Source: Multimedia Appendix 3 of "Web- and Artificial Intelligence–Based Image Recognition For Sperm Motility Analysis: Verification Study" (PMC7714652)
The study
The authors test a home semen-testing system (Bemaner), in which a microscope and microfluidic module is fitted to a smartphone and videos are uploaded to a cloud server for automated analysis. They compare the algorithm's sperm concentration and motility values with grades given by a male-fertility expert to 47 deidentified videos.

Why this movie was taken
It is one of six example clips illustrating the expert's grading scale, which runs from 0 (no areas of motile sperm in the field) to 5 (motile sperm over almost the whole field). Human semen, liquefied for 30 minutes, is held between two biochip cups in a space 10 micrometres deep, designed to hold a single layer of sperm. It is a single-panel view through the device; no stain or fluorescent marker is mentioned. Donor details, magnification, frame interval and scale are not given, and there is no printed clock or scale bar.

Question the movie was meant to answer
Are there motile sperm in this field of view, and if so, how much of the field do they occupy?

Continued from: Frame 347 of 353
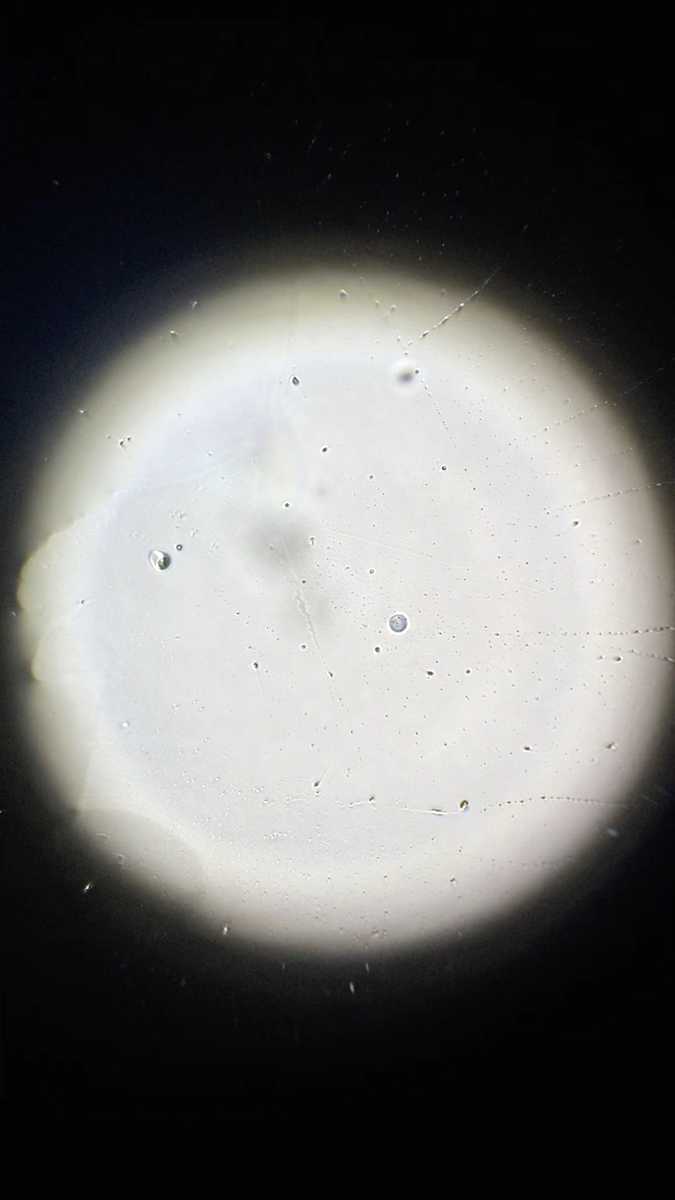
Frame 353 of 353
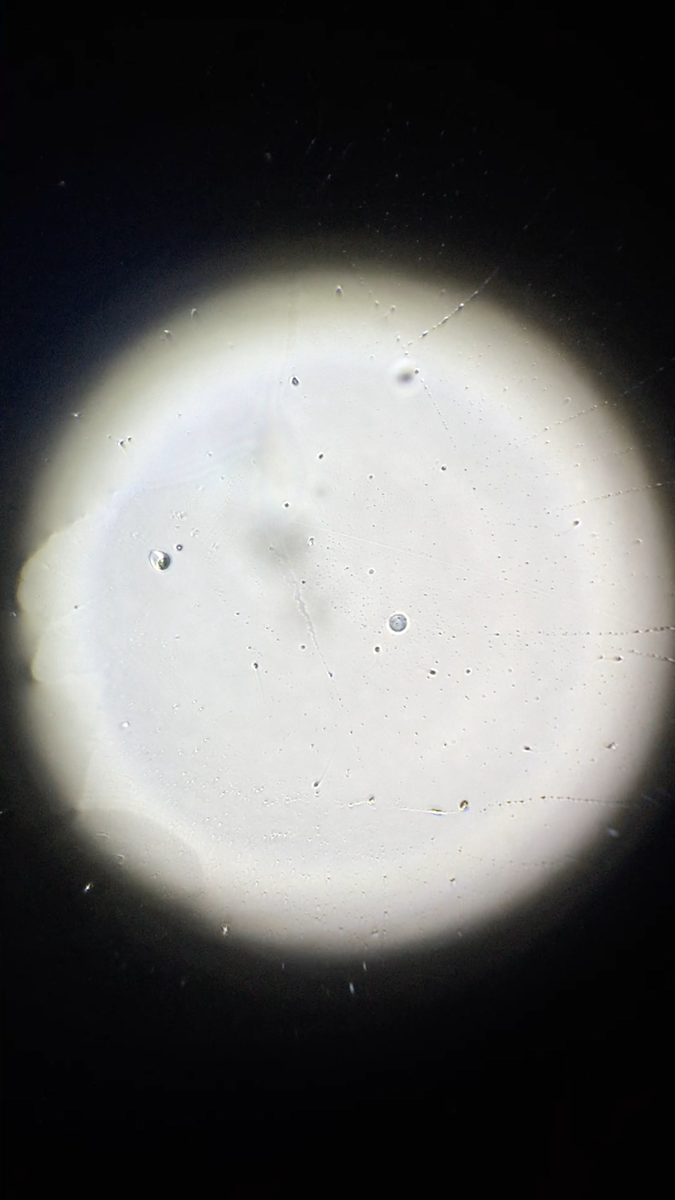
The motile sperm are still swimming as the clip ends, and the circling cells keep turning in their own senses. The upper-field sperm runs down and left, extending the bend that began after its leftward stretch. The one inside the bulging margin now heads mainly left and slightly down, so it is again approaching that margin from within. The third, at the upper rim, heads up and left. Their persistence favours lasting flagellar asymmetry, wall steering or both, which this movie cannot separate.

Near the upper and upper-left rim, one sperm moves down while others head left, as expected of independently powered cells. The slow sperm gains a little ground to the right, at about half their pace, while the round body and the tailed neighbours hold almost still.

The field therefore does contain motile sperm, about nine over the whole clip, but they are scattered and occupy a small part of it. The stationary tailed neighbours show no head swing and their tails keep their shape, so they are not beating detectably, and they drift less than loose particles, so they are probably held to the chip. They could still be living: the sperm in the upper-left margin sat still for over a third of the clip before swimming. A viability stain would be needed to tell living from dead.

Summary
Human sperm swim when ATP-driven dynein slides the flagellum's microtubules, sending bending waves along the tail; here the liquefied semen lets only about nine cells make headway. Motility was undecidable at frame 1, clear by frame 45 and still present at frame 353. One slow sperm left its stationary tailed neighbours in the lower left-centre group, passed a dot on the beaded line by frame 177 and an immotile sperm beside the round body by frame 263, and kept going right. Three faster cells had each turned through a full circle by about frame 260, one counterclockwise in the upper field, two clockwise around the bulging margin and at the upper rim, and all were well into a second loop at the end. A sperm in the upper-left margin sat still until about frame 130, then swam off. The round body and loose particles crept and the margin spread outward, showing weak drift that cannot explain the diverging paths. Most tailed cells stayed put. The beat is partly visible: swimmers' heads swing from side to side and the slow sperm's tail changes shape from frame to frame, while immotile heads and tails do not.

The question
Yes, motile sperm are present, but only as a few scattered cells occupying a small part of the field. The movie answers the first part clearly: independent, diverging tracks run from frame 1 to 353, and the swimmers' head swing is several times larger than any jitter of fixed particles. It answers the second part only partly. Most of the field holds no swimmer at any moment, but dim margins hide cells, tailless dots are uncertain, and no scale permits a concentration. The companion clips are labelled grades 0 and 2 to 5, so by elimination this is the grade 1 example. That fits: no swimming tracks were found in the grade 0 clip, and dozens of crossing tracks fill the grade 2 clip.

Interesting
Three sperm circle repeatedly, two in one sense and one in the other, and at least two more, one at the rim and one in the dim lower margin, follow broad arcs. They could be on opposite chip walls, have differently biased beats, or lie with opposite faces upward, which alone sets turning sense in non-rolling mouse sperm (PMC4354980). Human sperm pressed against one glass surface also turn both ways, with only a 56–75% clockwise bias (PMC4667638), so opposite walls are not required. I am confident of the paths, not the cause. High-speed imaging with focus tracking would give each cell's depth, orientation and beat asymmetry.

The slow sperm advances at under half the pace of most swimmers, and its head rocks about once every four to five frames against about every second frame in faster cells. A slower beat therefore probably explains much of its pace, though a beat faster than the camera can follow would be misread. Low ATP or surface drag could lie behind it. Faster recording and a measure of mitochondrial potential would help separate these.

One sperm was stationary for over a third of the clip and then swam at nearly full pace. It may have pulled free of the chip or restarted its flagellum; the movie cannot say which. A single short field count can therefore score a capable cell as immotile. Longer recording on coated and uncoated chips would test for sticking.

The round body drifts up and left by about one and a half of its own diameters from frame 1 to 353, while most loose particles drift mainly upward by less than one. A body wide enough to span much of the gap would probably feel the whole flow, and small particles near a wall only its slow edge; if it is a leukocyte, crawling is possible but less likely without visible shape change. I am fairly sure of the drift, unsure of identity. Tracer beads would map flow, and CD45 or peroxidase staining would test for a leukocyte.

